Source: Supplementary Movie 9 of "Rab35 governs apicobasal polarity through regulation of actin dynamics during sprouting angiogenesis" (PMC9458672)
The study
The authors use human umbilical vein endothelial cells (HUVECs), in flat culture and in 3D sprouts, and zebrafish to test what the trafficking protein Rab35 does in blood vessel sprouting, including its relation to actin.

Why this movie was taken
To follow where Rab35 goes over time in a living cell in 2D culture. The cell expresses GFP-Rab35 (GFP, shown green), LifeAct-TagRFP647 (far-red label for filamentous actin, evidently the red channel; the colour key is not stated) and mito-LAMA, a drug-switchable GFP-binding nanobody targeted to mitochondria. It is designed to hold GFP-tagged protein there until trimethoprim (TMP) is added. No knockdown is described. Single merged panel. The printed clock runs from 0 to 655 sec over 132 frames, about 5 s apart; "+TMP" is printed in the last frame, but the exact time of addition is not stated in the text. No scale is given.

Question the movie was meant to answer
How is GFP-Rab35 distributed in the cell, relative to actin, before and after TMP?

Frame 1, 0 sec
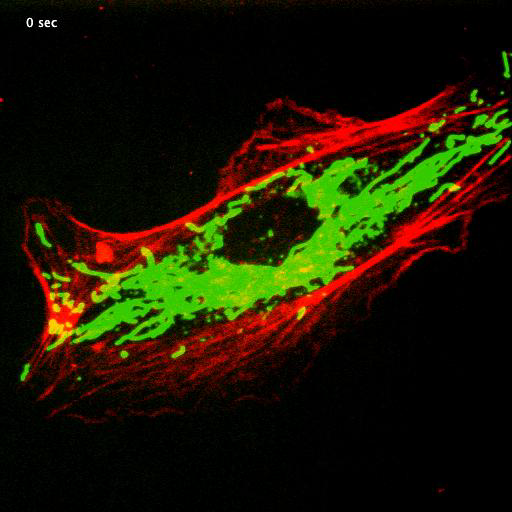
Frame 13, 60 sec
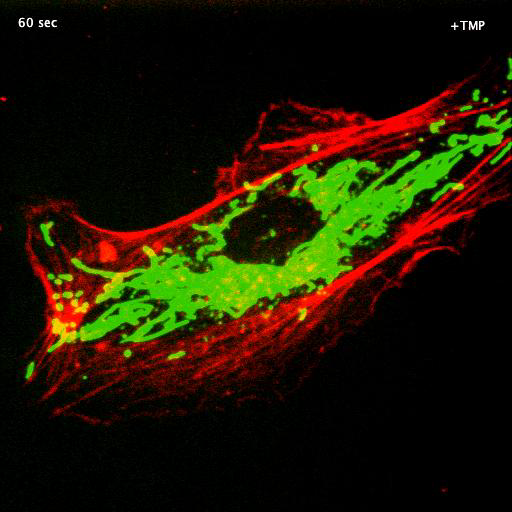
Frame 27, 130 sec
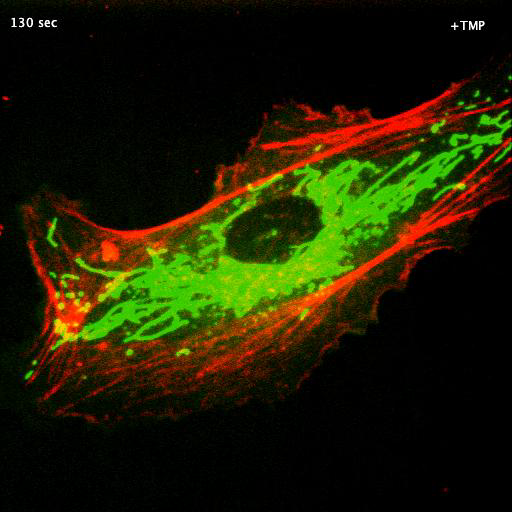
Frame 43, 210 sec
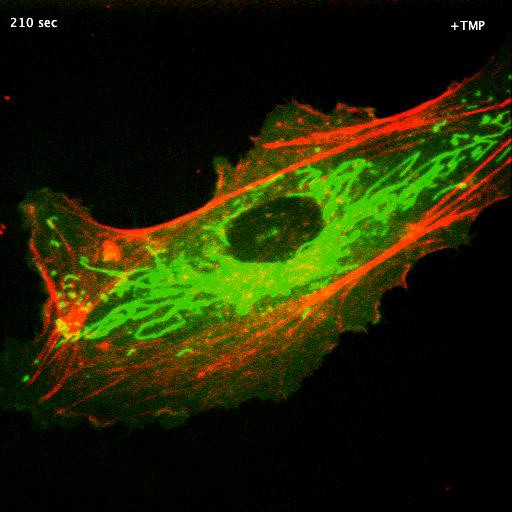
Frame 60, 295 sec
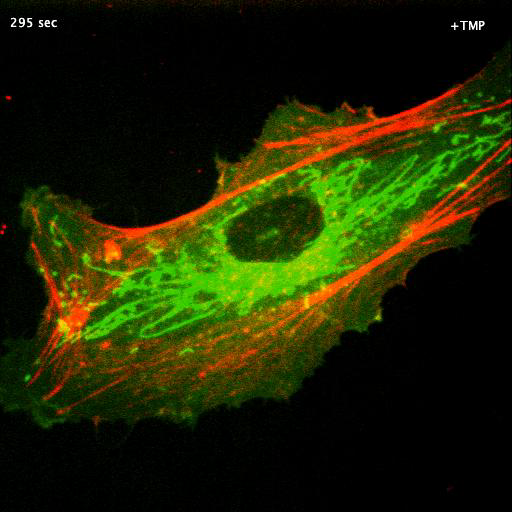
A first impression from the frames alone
A compact actin body gains Rab35 in one sub-region and changes from rounded to notched and lobed. Seen: the body is almost purely LifeAct-positive at 0 sec. Its GFP rises after TMP, its lower edge is notched by about 280 sec, and from about 380 sec one side is much richer in GFP than the rest. It persists for the whole movie, and small LifeAct spots lie beside it later. Inference: it may be an actin-coated macropinosome, endosome cluster or membrane invagination to which freed Rab35 is recruited, with the label dividing it into domains. The uneven filling is harder to explain by overlying haze alone, but local thickness could still do it.

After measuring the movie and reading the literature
Freed Rab35 gathers at one actin clump
In one cell, Rab35 freed from mitochondria collected over several minutes at two small spots inside the outline of one actin-rich clump, while the rest of that clump, and one other clump measured, showed only the general haze of released protein.

The tests that would identify this structure cannot be run on this material: there is no GFP-only release, volume dye, z-stack or endosome marker. What follows concerns one body in one cell.

The cell holds GFP-Rab35 on its mitochondria until TMP frees it. Near the narrow end sits a compact LifeAct-bright body, about 3-4 µm across, which persists for 655 s. After release GFP rises at two spots inside its outline. The main spot goes from 28 to about 106 grey levels above the surrounding cytosol, and this excess reaches half its rise at 240 s, against 135 s for the cytosol. It then stays within about 2 px of one place in the body. The second spot rises almost with the cytosol and later fades, so it is weaker evidence.

When the body's outline was placed elsewhere in the cell, no position matched its mean excess (0 of 2410, about 76 independent). A few did match its brightest point (2 of 2410, or 12 of 2890 with a looser limit). One punctum lying over the body by chance is therefore possible.

Several parts of the first reading fail. The body as a whole does not gain Rab35; its remaining LifeAct-bright area ends within a few levels of the cytosol. The notch is there from the first minute, and later lobing is slight. The body was already about three times greener than equally red fibres before TMP, and that pattern partly predicts the later one. Bleed-through, autofluorescence or out-of-focus signal could contribute to that baseline.

Of two measurable LifeAct clumps in this cell, only this one gained GFP. Other puncta appear away from it. The simplest account, inferred, is that freed Rab35 binds membranes lying in or against the body. A macropinosome is possible, but no hollow centre was seen and red saturation could hide one. A mitochondrion is unlikely for the main spot: captured mitochondrial signal falls from 202 to 156 while the spot rises, although a nearby mitochondrial tip stays bright.

No other opened movie can repeat the test (0 of 5): the other releases lack LifeAct. Movie 6 shows larger LifeAct patches with Rab35.

The paper says freed Rab35 avoids longer-lived F-actin and leaves this body unmarked in Fig 6f. Supplementary Fig 10b boxes an interior actin/Arp2 spot with faint Rab35. Rab35 at ruffles and on internal vesicles and phagosomes is known. This is a single plausible instance of a known kind.

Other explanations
1. Actin-coated macropinosome, phagosome or closed ruffle with Rab35 domains (about 15%). For: 3-4 µm, known Rab35 biology. Against: persists 11 min with constant area, no hollow centre, most of it gains no Rab35. Red saturation could hide a lumen. Dextran test impossible here.

2. An endosome or punctum above or below the body by chance, unrelated to it (about 10%). For: no z-stack; the maximum is matched at 2-12 other footprints. Against: two spots, fixed to the body within about 2 px.

3. Mitochondrial fragment (about 5% for the main spot, more for the second). Against: pixels that held captured GFP through the first minute fall from 202 to 156 (this includes any movement of mitochondria) while the main spot rises. For: the neighbouring mitochondrial tip stays bright (208 to 189), and dim out-of-focus signal could explain the early green.

4. Haze, thickness or red-to-green bleed (about 5% for the spots; sufficient for the rest of the body). Against: spot and remainder are both LifeAct-bright, but only the spot gains. For: green above fibre level at 0 s; no GFP-only release; display scale and linearity unknown.

5. Autofluorescent or lysosomal aggregate (about 5%). For: green at 0 s. Against: more than threefold rise in spot excess after TMP.

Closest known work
Nearest opened: PMC9458672 (source). Rab35 with cortical Arp2/actin, and an interior actin/Arp2 spot with faint Rab35 (Supplementary Fig 10b). Left as new: the time course of filling at two spots while the rest of the same LifeAct body gains nothing, in one body.

- PMC5902610 (opened): RAB35 relocates to circular dorsal ruffles and promotes macropinocytosis. Same protein with actin-rich membrane; differs: growth-factor-driven ruffles in MEFs.
- PMC4502309 (opened): Rab35 on intracellular vesicles, phagocytic cups, and again on maturing phagosomes. Same: internal membranes; differs: macrophages, particle uptake.
- PMC3380866 (opened): WASH forms discrete domains on enlarged endosomes. Same: actin-linked domains; differs: passages read concern WASH, retromer and HRS.
- PMC4163657 (abstract only): Rab35 and MICAL-L1 at Arf6-positive recycling endosomes.
- PMC5512060 (abstract only): Rab35 in endothelial Weibel-Palade body exocytosis.

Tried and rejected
- Whole-body recruitment: rejected; most of the body follows the haze.
- Rounded-to-notched change at 280 s: rejected as timed; notch present from the start, late lobing about one per-frame sd.
- Onset at 380 s: rejected; rise begins at 90-110 s.
- Second LifeAct clump as a repeat: negative.
- Uniqueness of the main spot's brightness alone: not established (2 of 2410, 12 of 2890 footprints match).
- Kinetics of other puncta in fixed windows: mostly unreliable because of nearby mitochondria.
- LAMA literature search: nothing relevant.

